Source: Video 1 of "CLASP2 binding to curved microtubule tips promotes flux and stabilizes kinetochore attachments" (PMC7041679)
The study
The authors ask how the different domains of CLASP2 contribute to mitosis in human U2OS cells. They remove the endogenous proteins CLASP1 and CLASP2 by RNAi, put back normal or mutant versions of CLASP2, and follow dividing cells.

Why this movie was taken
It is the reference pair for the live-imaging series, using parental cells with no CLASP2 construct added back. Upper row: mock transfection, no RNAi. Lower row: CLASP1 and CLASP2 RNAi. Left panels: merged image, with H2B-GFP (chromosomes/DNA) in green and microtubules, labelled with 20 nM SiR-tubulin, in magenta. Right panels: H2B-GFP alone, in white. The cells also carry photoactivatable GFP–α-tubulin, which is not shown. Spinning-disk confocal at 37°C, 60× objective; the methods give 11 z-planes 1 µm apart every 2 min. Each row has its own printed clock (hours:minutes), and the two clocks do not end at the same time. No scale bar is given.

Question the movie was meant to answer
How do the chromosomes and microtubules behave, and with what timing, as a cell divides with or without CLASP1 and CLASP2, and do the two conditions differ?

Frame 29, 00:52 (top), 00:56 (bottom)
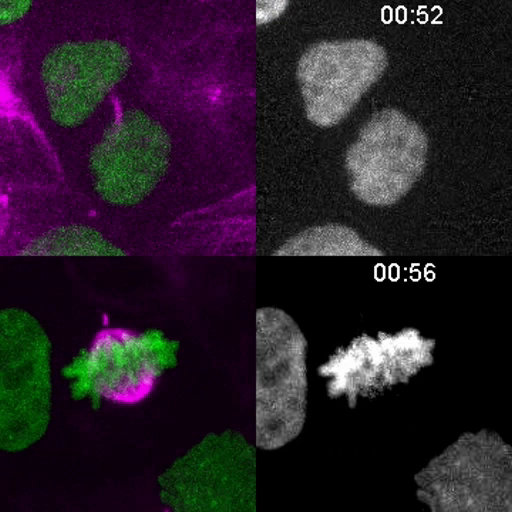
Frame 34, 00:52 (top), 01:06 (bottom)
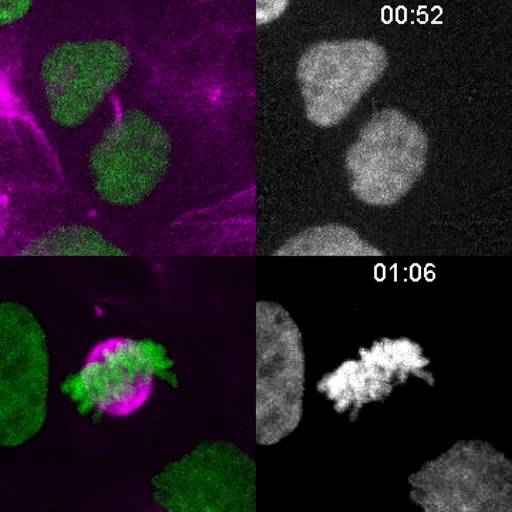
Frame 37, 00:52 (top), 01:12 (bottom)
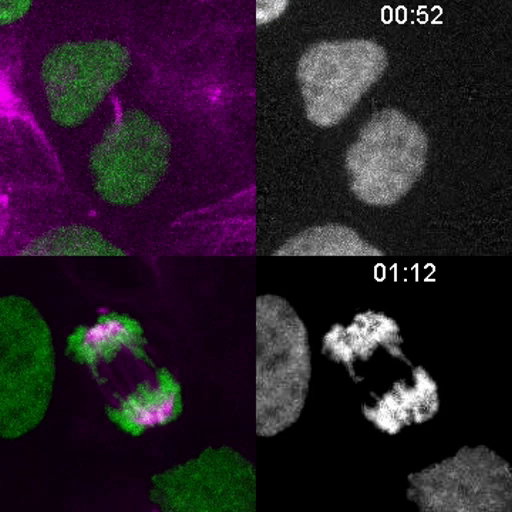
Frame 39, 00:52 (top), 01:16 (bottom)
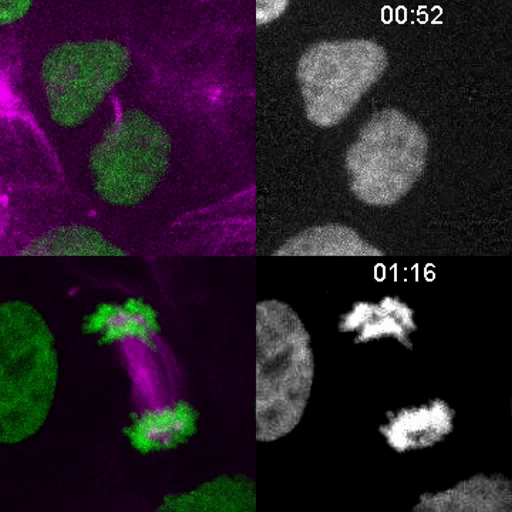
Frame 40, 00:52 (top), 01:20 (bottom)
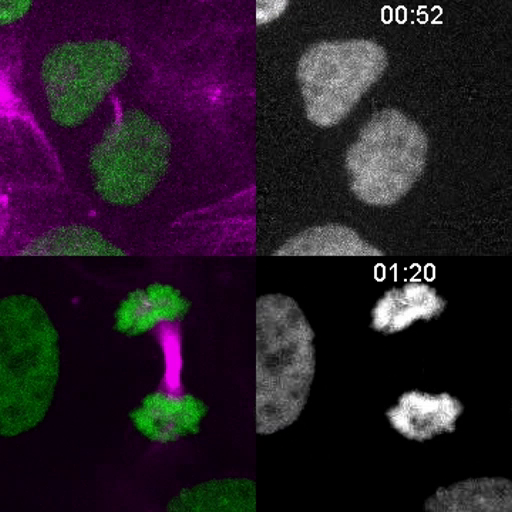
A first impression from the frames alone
Stretched anaphase strands arise at both plate edges, where chromosomes were poorly aligned just before. At 01:06 an arm projects near one plate end and the other end bends toward the same pole. At 01:12 the trailing chromatin is not a single strand: one set has a strand at each outer edge, each facing a projection on the sister set. One nearly spans the gap. On the other side, a separate H2B speck remains at 01:14. Both are resolved by 01:20. The positions suggest that the late-aligning peripheral chromosomes are also the last to disentangle, through merotelic attachment, unresolved catenation or arms caught outside the spindle caps. Large chromosomes tend to lie peripherally and have long arms (established knowledge), which could give the same pattern without an attachment error. The control also trailed arms at 00:22, but no strand spanned its gap.

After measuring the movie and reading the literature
Two edge strands are the paper's lagging chromosomes
In the one cell shown without CLASP1 and CLASP2, two strands of chromosome trail toward opposite edges of the separating sets and are then pulled in; the authors already describe two lagging chromosomes here, and the movie cannot show that they came from the chromosome arms that stuck out of the plate beforehand.

The proposed origin is untested: no chromosome can be followed through anaphase onset, there are no centromere or bridge markers, and there is one depleted parental cell. The event itself is real and already in the paper.

When a cell divides, the two chromatid sets should part cleanly. In the cell lacking CLASP1 and CLASP2, strands of H2B-labelled chromatin hang from both sides of the upper set at 01:12, toward projections on the lower set. Their tips lie about 0.5-0.7 of the way from centre to edge. The right strand connects the sets at a low threshold and breaks at a higher one. On the left, a detached-looking speck at 01:14 becomes a nub on the lower set at 01:16; a right remnant is still present then, and nothing remains at 01:20. Paired strands of this reach appear in 1 of 7 cells examined.

The plate beforehand was formed, with arms beside the spindle, so 'poorly aligned' overstates it. The left arm was prominent in 10 of the last 13 metaphase frames, the right in only the final two, and central arms in two. In the finding's favour, prominent arms at both edges at once were uncommon, 3 of 22 frames. Against it, a projected rim has only two sides, and at 01:10 the masses overlap and every arm is lost.

The other movies do not settle it. Wild-type rescue also trails arms at both edges, but shorter ones at comparable separation. Main laggards are interior in V7 and V6, while V3 and V9 each have one toward an edge and one inside. So edge position is neither particular to depletion nor the rule. A test of whether arm direction predicts which set trails gave inconsistent signs.

The Video 1 legend names two lagging chromosomes that reintegrate, Fig. 5A shows the frame, and Fig. 5D plots such errors and fates. The authors told a reviewer that the origin was beyond their study. The broader idea has been tested elsewhere: late-aligning chromosomes lag more, and chromosomes at the nuclear periphery congress later and mis-segregate more.

The best reading is two transient trailing chromosomes, either attachment laggards or long arms that retract slowly, with a short-lived bridge possible. What is left as new is a near-edge position in one cell and a guess about its cause.

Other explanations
First four are exclusive causes; the fifth is the finder's added claim about origin.
1. Attachment error such as merotely (45%). For: CLASP loss raises lagging chromosomes in the paper; retraction. Against: no kinetochore marker; tapering strands rather than isolated chromosomes.
2. Long arms at the rim, no attachment error (35%). For: wild-type rescue V2 trails arms at both edges (-0.98/-1.01 and +0.97/+1.04) with no error noted in its legend; the control has rim arms. Against: V2 edge arms are 8.1-9.4 px at 70 px separation and the control's longest is 9.2 px at 86 px, versus 19.4 px at 79 px here; V2's longest at 70 px is interior (-0.51, 11.2 px).
3. Unresolved catenation, a short-lived bridge (15%). For: thin right strand with a facing horn. Against: connection gone one frame later; no marker.
4. Projection, focus or splice artefact (<5%). Frames are coherent and strands shorten progressively; only 01:18 is absent.
5. The chromosomes protruding at the plate edges are the ones that trail (15-20%, untested). For: arms at both edges at 01:06 precede strands on both sides; prominent arms at both edges at once are uncommon (3 of 22 frames from 00:26 to 01:08, and 1 of the last 13); the mock control has none >=9 px at an edge in 4 frames (different threshold). Against: a projected rim has only two sides, a left arm was nearly always present, and V7 and the V6 speck lag in the interior.

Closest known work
NEAREST: PMC7041679, the source (passages and figures opened): same cell, same two laggards. Left as new: only their near-edge position and the unproven link to protruding arms.
PMC6359495 (passages opened): tracked late-aligning chromosomes lag more often than aligned ones. Same idea, tested directly; differs in perturbation (Kid/KIF4A depletion; CENP-E inhibitor washout for the tracking), and without the drug the sample was too small for significance.
PMC9300461 (passages opened): chromosomes at the nuclear periphery congress more slowly and mis-segregate more; misalignments and laggards in 18/77 cells with misaligned metaphase chromosomes versus 3/112 without. Differs: interphase nuclear periphery, not the rim of an aligned plate; no CLASP depletion.
PMC8629432 (passages opened): lazy anaphase kinetochores corrected by Aurora B; could explain resolution; no rim position in the passages read.
PMC10082326 (abstract only): review of errors that satisfy the checkpoint.

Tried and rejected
Profile correlation of pre-anaphase arm direction with sister-set trailing in six cells: inconsistent (depleted cell +0.43 to +0.46 at frame 37 but -0.56 to -0.71 at frame 38; control all negative; V2 mostly negative; V3, V6, V7 mixed). It was not validated on a known case, so it neither supports nor refutes. The first protrusion measure gave spurious hits from neighbouring nuclei and was replaced; similar far-off hits in a check were ignored. A check's printout ended before V3, so V3 positions are by eye; V9 was also by eye. My earlier draft called both V3 laggards central; on rechecking, one lies toward one end. The top row is frozen after 00:52, which does not affect the depleted cell.

